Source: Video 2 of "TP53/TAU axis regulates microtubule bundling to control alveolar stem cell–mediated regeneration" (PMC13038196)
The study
The authors culture mouse alveolar type 2 cells (AT2s, small and cuboidal) on fibronectin, where they differentiate through a transitional state towards alveolar type 1 cells (AT1s, large and thin), and study how the microtubule network changes and what controls it.

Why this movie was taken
It is part of the basic description of microtubule growth in control cells, without gene deletion. AT2s were transduced with a lentivirus carrying EB1-EGFP, which binds growing microtubule plus ends, so growing ends appear as moving bright spots or short streaks (comets). Single panel, greyscale, live imaging in a glass-bottom dish. The methods give 1.5 s between frames; no clock or scale bar is visible in the frames seen. From the order in the text this is most likely the early stage, day 7 of culture (transitional cells), with Video 3 being day 14; the file itself does not state the day.

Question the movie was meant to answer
Where in the cell do microtubule plus ends grow, in which directions and how fast?

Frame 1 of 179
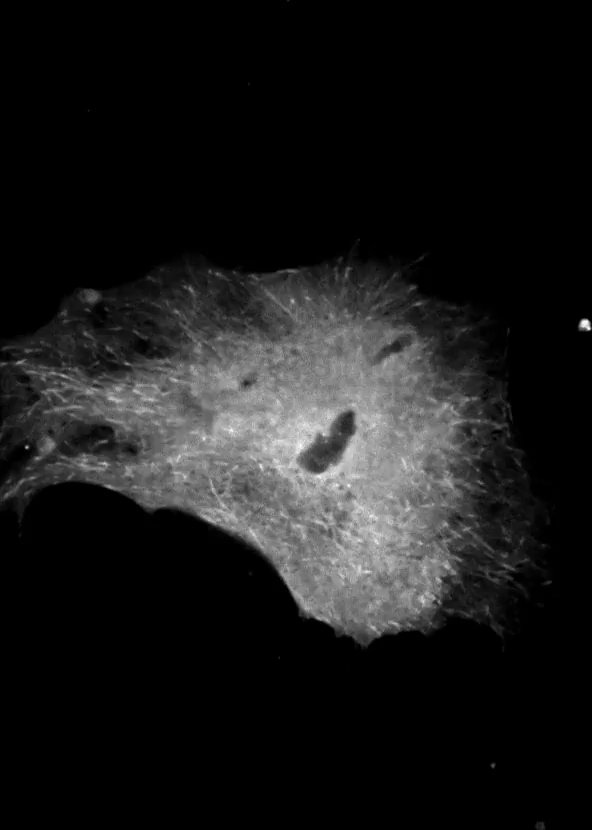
This is a mouse alveolar type 2 cell, probably in transition towards the thin type 1 form, rebuilding its microtubule network as it flattens on fibronectin. Microtubules grow mainly by adding GTP-tubulin at their plus ends. EB1 recognises the short stretch behind each growing tip and lets go as the lattice matures, so EB1-EGFP marks growing ends as comets, while paused, shrinking or stable microtubules stay largely unmarked. The movie will test where these ends grow, which way and how fast, and so whether growth radiates from one organising centre or starts at many sites.

The cell has already lost the compact cuboidal shape: it is broadly spread, with a thin margin and a wide extension leaving the field. Many microtubules are growing at once. Their comets lie roughly perpendicular to much of the outer margin but along the extension, and some run parallel to the smooth concave edge, which is probably under tension between adhesions. Unbound EB1-EGFP makes the thicker centre hazy and hides comets there, so the lack of an obvious single focus does not rule out a centrosomal array. The sharp dark bodies exclude EB1 and may be vacuoles or other organelles; their identity is uncertain. Direction and speed need later frames.

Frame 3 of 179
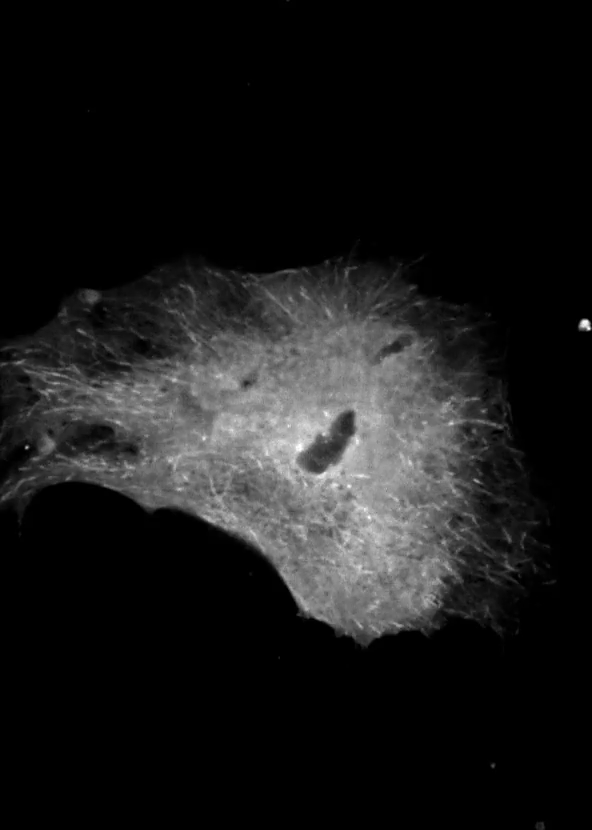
Microtubule plus ends keep turning over within seconds while the cell itself holds still. Over about 3 s the outline, the concave edge and the dark bodies stay put, but the EB1 comets are redistributed, most clearly in the thin margin opposite the extension, where streaks now lie in slightly different places. That fits EB1 exchanging quickly at growing tips: each comet shifts as new GTP-tubulin is added and the older lattice behind it loses EB1. Some peripheral comets seem to have moved outward, but they are too crowded to pair with confidence, and without a scale bar I cannot give a speed.

By contrast, a few thin, branched-looking lines near the concave edge persist. They are probably EB1-EGFP weakly coating microtubule lattice, or several ends following a shared track, so not every bright line is a growing tip. Bright spots beside the large dark body could be ends growing vertically or a nucleation site; neither is established.

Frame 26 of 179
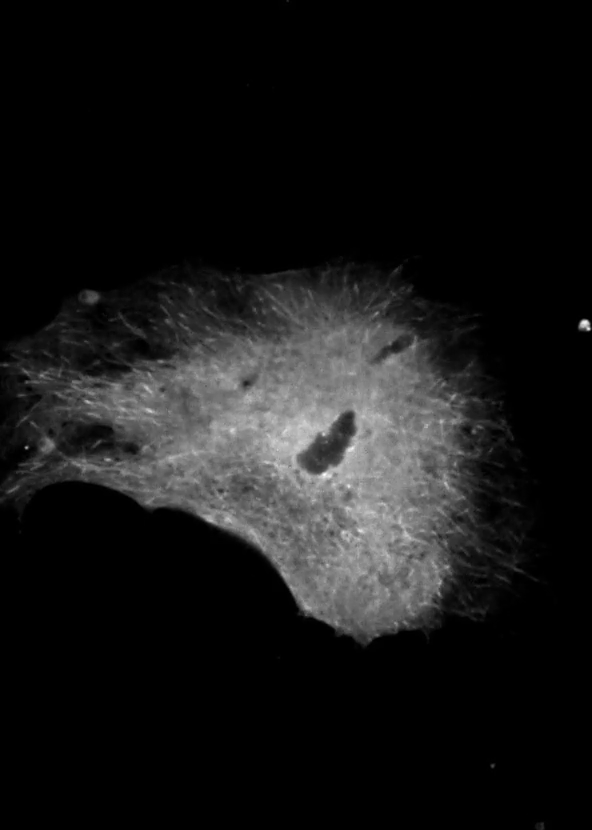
Microtubules are growing outward from the cell body, with individual plus ends starting and stopping while the array keeps its layout. Over about 35 s, EB1 comets followed one by one run away from the cell body in the extension (about nine in ten) and toward the edge in the outer margin (about eight in ten). Plus ends therefore mostly face outward here, and the extension is a largely same-facing array, which could direct transport toward its far end. Growth is similarly fast in margin and extension: a comet would need roughly two minutes to cover the length of the large dark body. Without a scale this cannot be turned into micrometres.

Growth also occurs deep in the cell. Short, curved EB1 streaks appear beside and below the large dark body, then fade, as expected if ends grow there briefly and then pause, shrink or leave focus. One spot in the notch of that body persists, so it could be a centrosome or another EB1-rich site.

The branched lines near the concave edge are now much less distinct, which weakens my suggestion of lasting lattice coating. The far margin looks dimmer, but bleaching or focus drift could explain this, so I do not infer less growth.

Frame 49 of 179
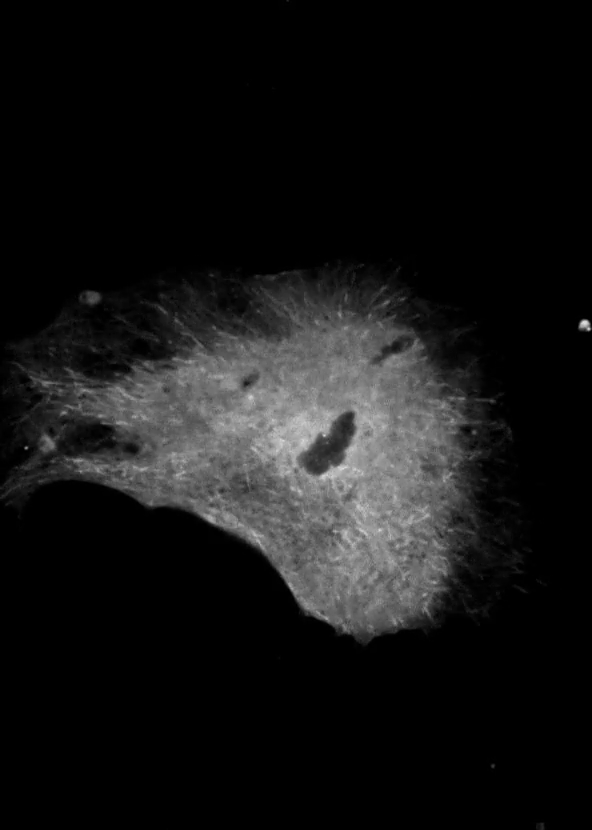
Microtubule ends keep growing outward, in two differently ordered populations. In the thin outer margin EB1 comets still fan toward the edge, and in the extension they stay aligned with its length and run mostly away from the cell body. In the broad lobe beyond the large dark body, short comets lie at many angles and some cross, yet they are not growing at random: about two in three of those that could be followed move outward and fewer than one in ten move back toward the dark body. The lobe is thus a looser version of the same outward array. Along the inner side facing the concave edge, comets go in both directions.

Outward bias over so much of the cell fits an origin near the dark body, whether centrosome, Golgi or both, with microtubules bending in the thicker lobe. In other epithelia such arrays occur: in basal mouse keratinocytes EB1-marked ends grow roughly radially from a centrosome, whereas in the next layer they grow in all directions (PMC5605193). This cell looks more like the first case at its edges, but that does not identify its organiser. The EB1 spot in the notch persists, yet no comets can be traced leaving it.

Bright spots near the concave edge come and go within seconds, consistent with brief growth or ends crossing focus. A small bright patch in the lobe, with short parallel lines, keeps its place, so not all EB1 signal there is growing tips. The concave edge barely moves, so this turnover maintains the array without visible spreading.

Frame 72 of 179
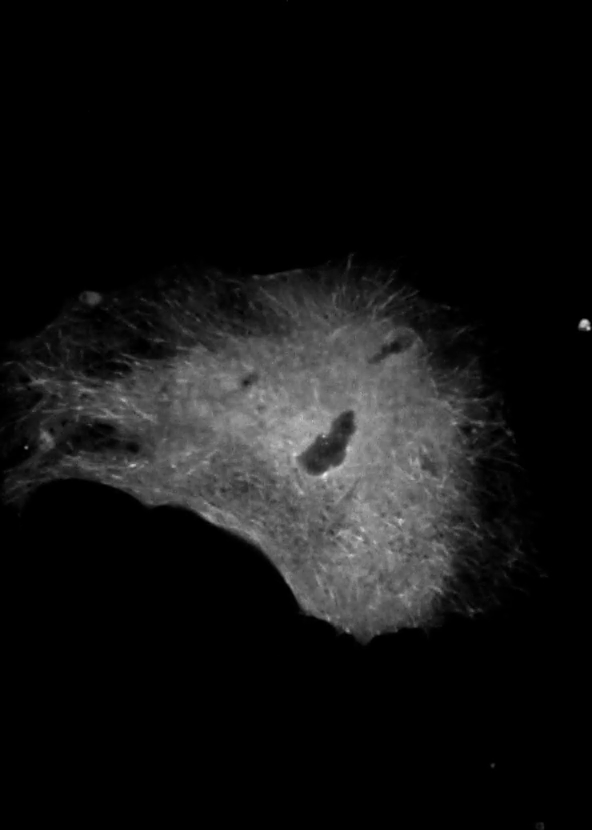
Plus-end growth continues out to the thin margin. On the side opposite the extension, EB1 comets are now distinct almost to the cell's limit, many pointing outward and some oblique or crossing. Growth there had therefore not stopped when this margin looked dimmer earlier. A small focus shift toward the substrate could explain the clarity, so I do not infer faster or more frequent growth. In the extension, comets remain mostly lengthwise, while the lobe keeps its short comets at mixed angles.

Beneath the large dark body, a narrow streak that excludes EB1 becomes clearer and persists. It could be an actin bundle or a membrane fold displacing cytoplasm, but no actin marker tests this. A bright EB1 spot at that body's lower edge also lasts about 12 s, longer than a passing comet should stay put. A stalled end, successive ends or a fixed EB1-rich site are possible; no comets visibly radiate from it. The outline and notch spot remain steady.

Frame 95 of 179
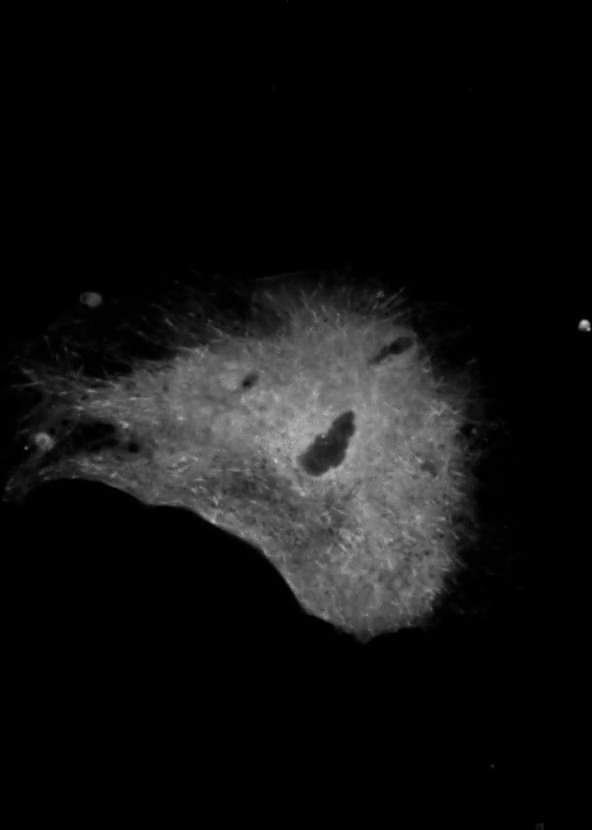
Plus-end growth continues through this 35 s, and the slice now in focus shows that it is not confined to the cell's thin base. EB1 comets in the outermost margin fade progressively, yet the few still visible keep their outward fan. Over the same period the thick body's border and the dark bodies sharpen. The focal plane has probably moved up from the substrate. Margin retraction is less likely, because the faint upper edge and the concave edge stay in place, so I do not read the fading as growth arrest.

In the lobe, short comets at mixed angles are still being replaced. Microtubules there probably grow at several depths, as expected where thicker cytoplasm constrains them less than a thin sheet does.

The EB1 spot at the large dark body's lower edge is lost within about 6 to 12 s, which weakens the idea of a fixed site, while the notch spot persists. The EB1-excluding streak also fades, consistent with a structure near the base, still unidentified.

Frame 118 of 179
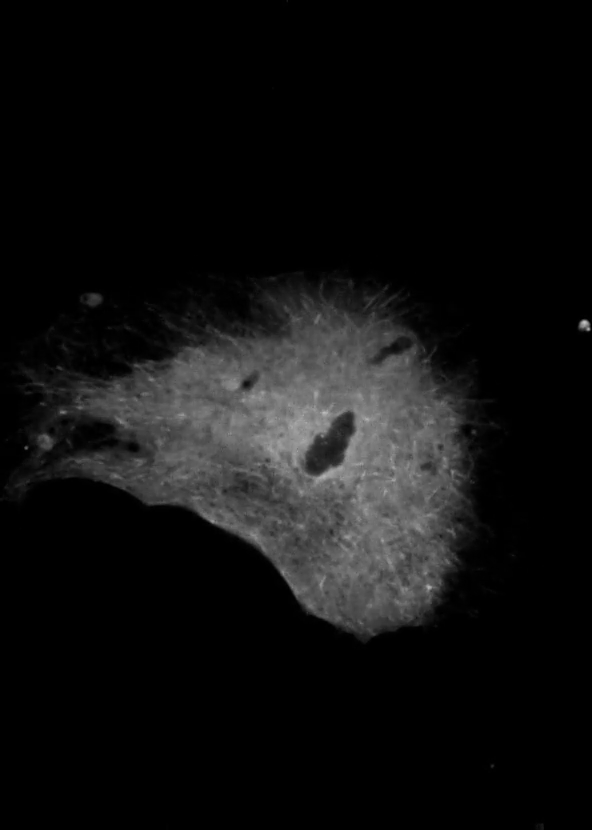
Plus ends keep growing from the interior to the margin, and some now appear to follow the surface of the large dark body. Its lower edge regains a bright EB1 spot midway through this 35 s; by the end, EB1 forms a curved streak hugging that border. Microtubules probably bend around this obstacle, or several ends share a track there. This reopens the possibility of a recurrent growth site, which I discounted when the earlier spot vanished, though no radiating comets establish nucleation. The notch spot persists, still without a visible aster.

The body's border beside the streak draws in slightly. It could be deforming, but a changing focal slice through an irregular object would look the same.

Comets in the thin margin opposite the extension come back for about 10 to 15 s early in this interval, then fade again by the end, and the upper margin brightens and dims in step with it. Two separate margins changing together, and reversibly, point to the focal plane moving rather than to growth stopping and restarting. Outward-pointing comets stay distinct at the upper margin, and the lobe's short comets are still replaced, at varied angles but mostly moving outward. The concave edge holds; the faint far margin is now too dim to judge.

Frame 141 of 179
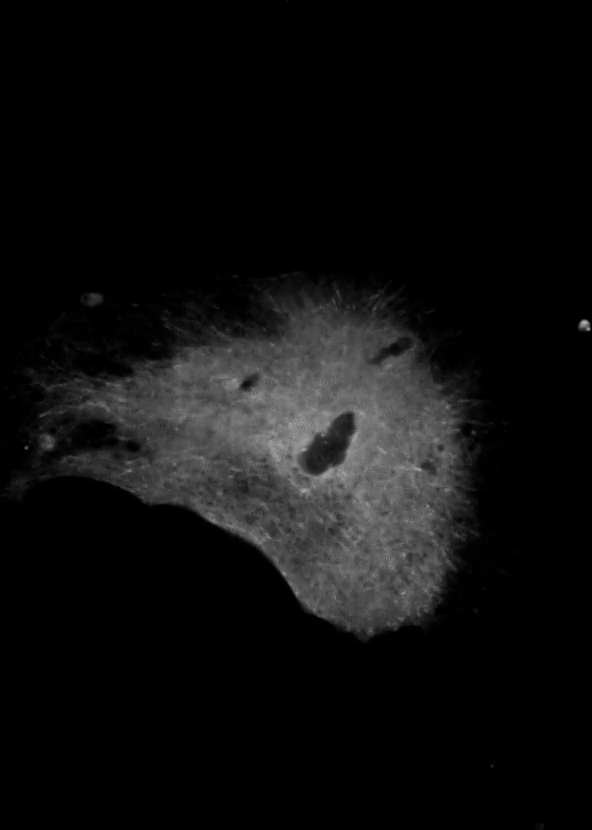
Plus ends keep growing throughout the cell, but the EB1 streak hugging the large dark body's lower edge does not last. It brightens for about 12 s, then breaks up and is gone from that border by the end. This fits one or more ends passing around an obstacle better than a permanent growth site. Meanwhile, short streaks come and go in the cytoplasm on the body's extension side, so growth near the cell centre is ongoing. They share no clear point of origin, and the notch spot still has no visible aster.

The body's lower end, which had seemed to draw in, widens again with a greyer rim. At about the same time part of the narrow EB1-excluding streak below the body becomes visible again in its old place. A fixed structure that fades and returns, with little change elsewhere in the body's outline, favours a shifting focal slice over real deformation, though neither is excluded.

In the lobe, comets keep their varied angles but still move mostly outward, and become fainter. They travel about as fast as before, so bleaching or the focus shift explains the fading better than slower growth. The outward fan at the upper margin, the outward growth along the extension and the concave edge all hold; the far margin can no longer be followed.

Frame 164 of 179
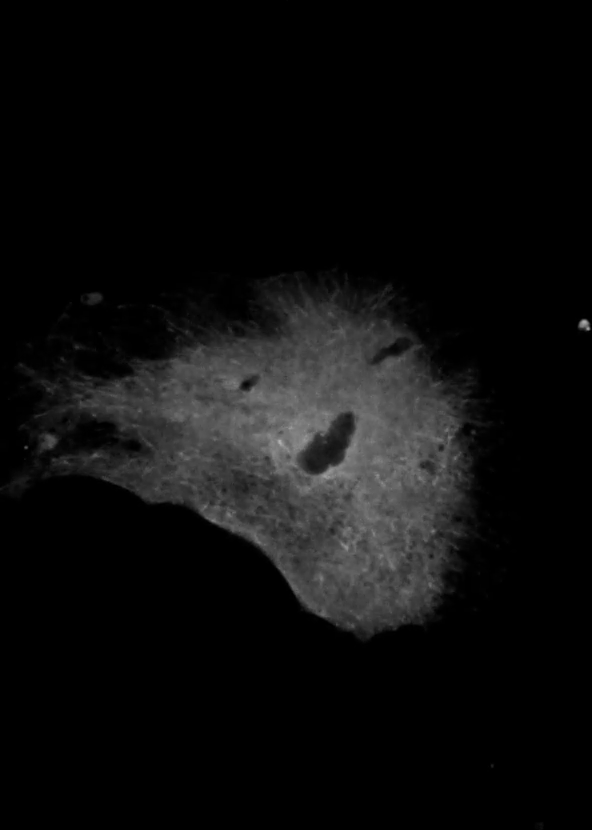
Plus-end growth remains at steady state over these 35 s: comets still run mainly outward in the margin, lobe and extension, at about their earlier speed. In the lobe below the large dark body, a small patch of EB1 signal stays in place as a mesh of short bright lines between small dark gaps, and is somewhat more distinct toward the end. The patch was already there in earlier intervals, with its parallel lines in nearly the same positions, so it is a lasting feature rather than a new burst of growth. Growing ends should leave a given spot within seconds. The fixed pattern therefore suggests cytoplasm squeezed between organelles, EB1 weakly coating stable microtubules, or a track used repeatedly; without an organelle or tubulin marker these cannot be separated. No comets clearly radiate from it, so nothing marks it as a nucleation site.

Beside the large dark body, on its extension side, short streaks still come and go, and a bright one appears late. The lower-edge streak has not re-formed, which supports passing ends over a permanent growth site. The notch spot persists without an aster.

The cell interior dims gradually while comets stay distinct at the upper margin and in the lobe, so bleaching or loss of out-of-focus haze is likelier than reduced growth. The concave edge holds, while the far margin is too dim to judge.

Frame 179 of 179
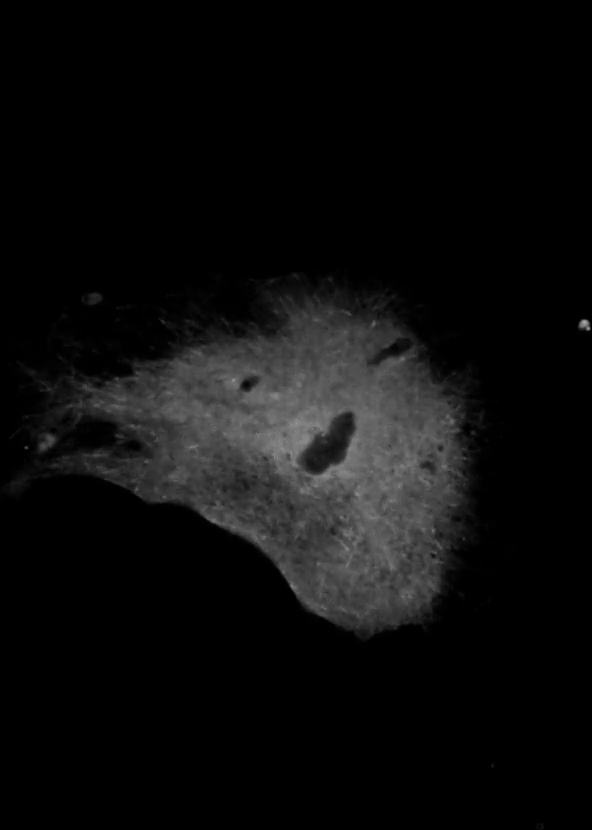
Microtubule plus ends keep growing outward to the end of the movie. Beside the large dark body, on its extension side, the bright EB1 streak weakens within several seconds, leaves thin faint lines and is barely visible at the end, as expected of passing ends. The mesh in the lobe behaves differently: it dims only as much as its surroundings, and its oblique lines are still in place in the last frame. That supports a fixed structure or stable microtubules over a temporary cluster of growing ends. The notch spot persists without an aster.

Over the whole movie, growth is spread from interior to margin and points mainly away from the cell body: about eight in ten comets at the margin, nearly nine in ten in the extension and seven in ten in the lobe move outward. Near the concave edge and close to the dark body, directions are mixed. Comet paths together point back to the neighbourhood of the large dark body, consistent with a centrosomal or Golgi-based array there, though a cell with microtubules simply aligned to its spread shape could look similar and no aster is seen. Growth keeps a nearly constant pace throughout. The cell meanwhile changes little; the free edge under the extension draws in slowly, by about a tenth of the dark body's length, so this is a dynamic array inside a nearly stable shape. Speed in micrometres would need a scale.

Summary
Microtubules in this flattened cell extend at plus ends, where EB1 binds briefly before the lattice matures. Over about 267 s, comets were continually replaced while the layout, direction and pace of growth changed little. EB1 comets grew outward through the margin, along the extension away from the cell body, and, at more varied angles but still mostly outward, through the lobe. Signal in the thin margin opposite the extension fell early, then rose and fell several times: it recovered partly at about 50 s and 105 s, faded by about 141 s, returned briefly at about 153 s and was lost again by about 175 s. The upper margin changed in step during the later swings, so a moving focal plane on top of bleaching is more likely than growth stopping. Short-lived EB1 features formed and vanished around the large dark body (about 155 to 210 s), whereas a small EB1 mesh in the lobe kept its place from the first minute to the end. The concave edge barely moved, apart from a slight drawing-in under the extension; the dim far margin cannot be followed to the end. General dimming, shared by fluorescent debris, probably reflects bleaching, so it is not evidence of slowing growth.

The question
Largely answered, except for absolute speed. Where: plus ends grow throughout the cell, from around the large dark body to the margin. Direction: comets followed individually move outward in about eight of ten cases at the margin, nearly nine of ten in the extension and seven of ten in the lobe, with mixed directions near the concave edge and close to the dark body. Origin: their paths together point back to the neighbourhood of the large dark body, but central haze hides the starting points, so a centrosome, the Golgi or a more scattered origin all remain possible. Speed: similar in margin, extension and lobe and nearly constant over time; a comet would take about two minutes to cover the length of the large dark body. Micrometres per minute need a pixel size. One cell also cannot show how growth changes with differentiation.

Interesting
1. The array is outward-growing nearly everywhere but looser in the lobe and mixed along the concave side. In mouse epidermis, EB1-marked ends grow radially in basal cells and in all directions once cells differentiate (PMC5605193); this cell may lie nearer the radial state, which would fit an early stage. I am confident of the directions, unsure of the cause. Test: track EB1 in three dimensions with centrosome and Golgi markers, and image regrowth after nocodazole washout. In endothelial cells lacking centrosomes, Golgi membranes took over nucleation in that assay (PMC5898915).

2. The large dark body excludes EB1, and a streak briefly followed its lower edge. Microtubules may bend around it. It could be a vacuole, another organelle or, less likely, an irregular nucleus: in the companion movie the thick cell centre shows no such dark body, which suggests that nuclei need not appear dark with this marker. Confidence is moderate for the streak, low for identity. Test: DNA, membrane and lysosome or lamellar-body dyes, with a tubulin label.

3. Two EB1 features stay fixed while comets pass: a spot in that body's notch, without a visible aster, and the mesh in the lobe. The spot could be a centrosome or an EB1-rich deposit; the mesh could be stable microtubules weakly coated with EB1 or cytoplasm between organelles. Confidence is low. Test: pericentrin, gamma-tubulin and acetylated-tubulin staining of the same cell, and photobleaching to ask whether EB1 exchanges there.

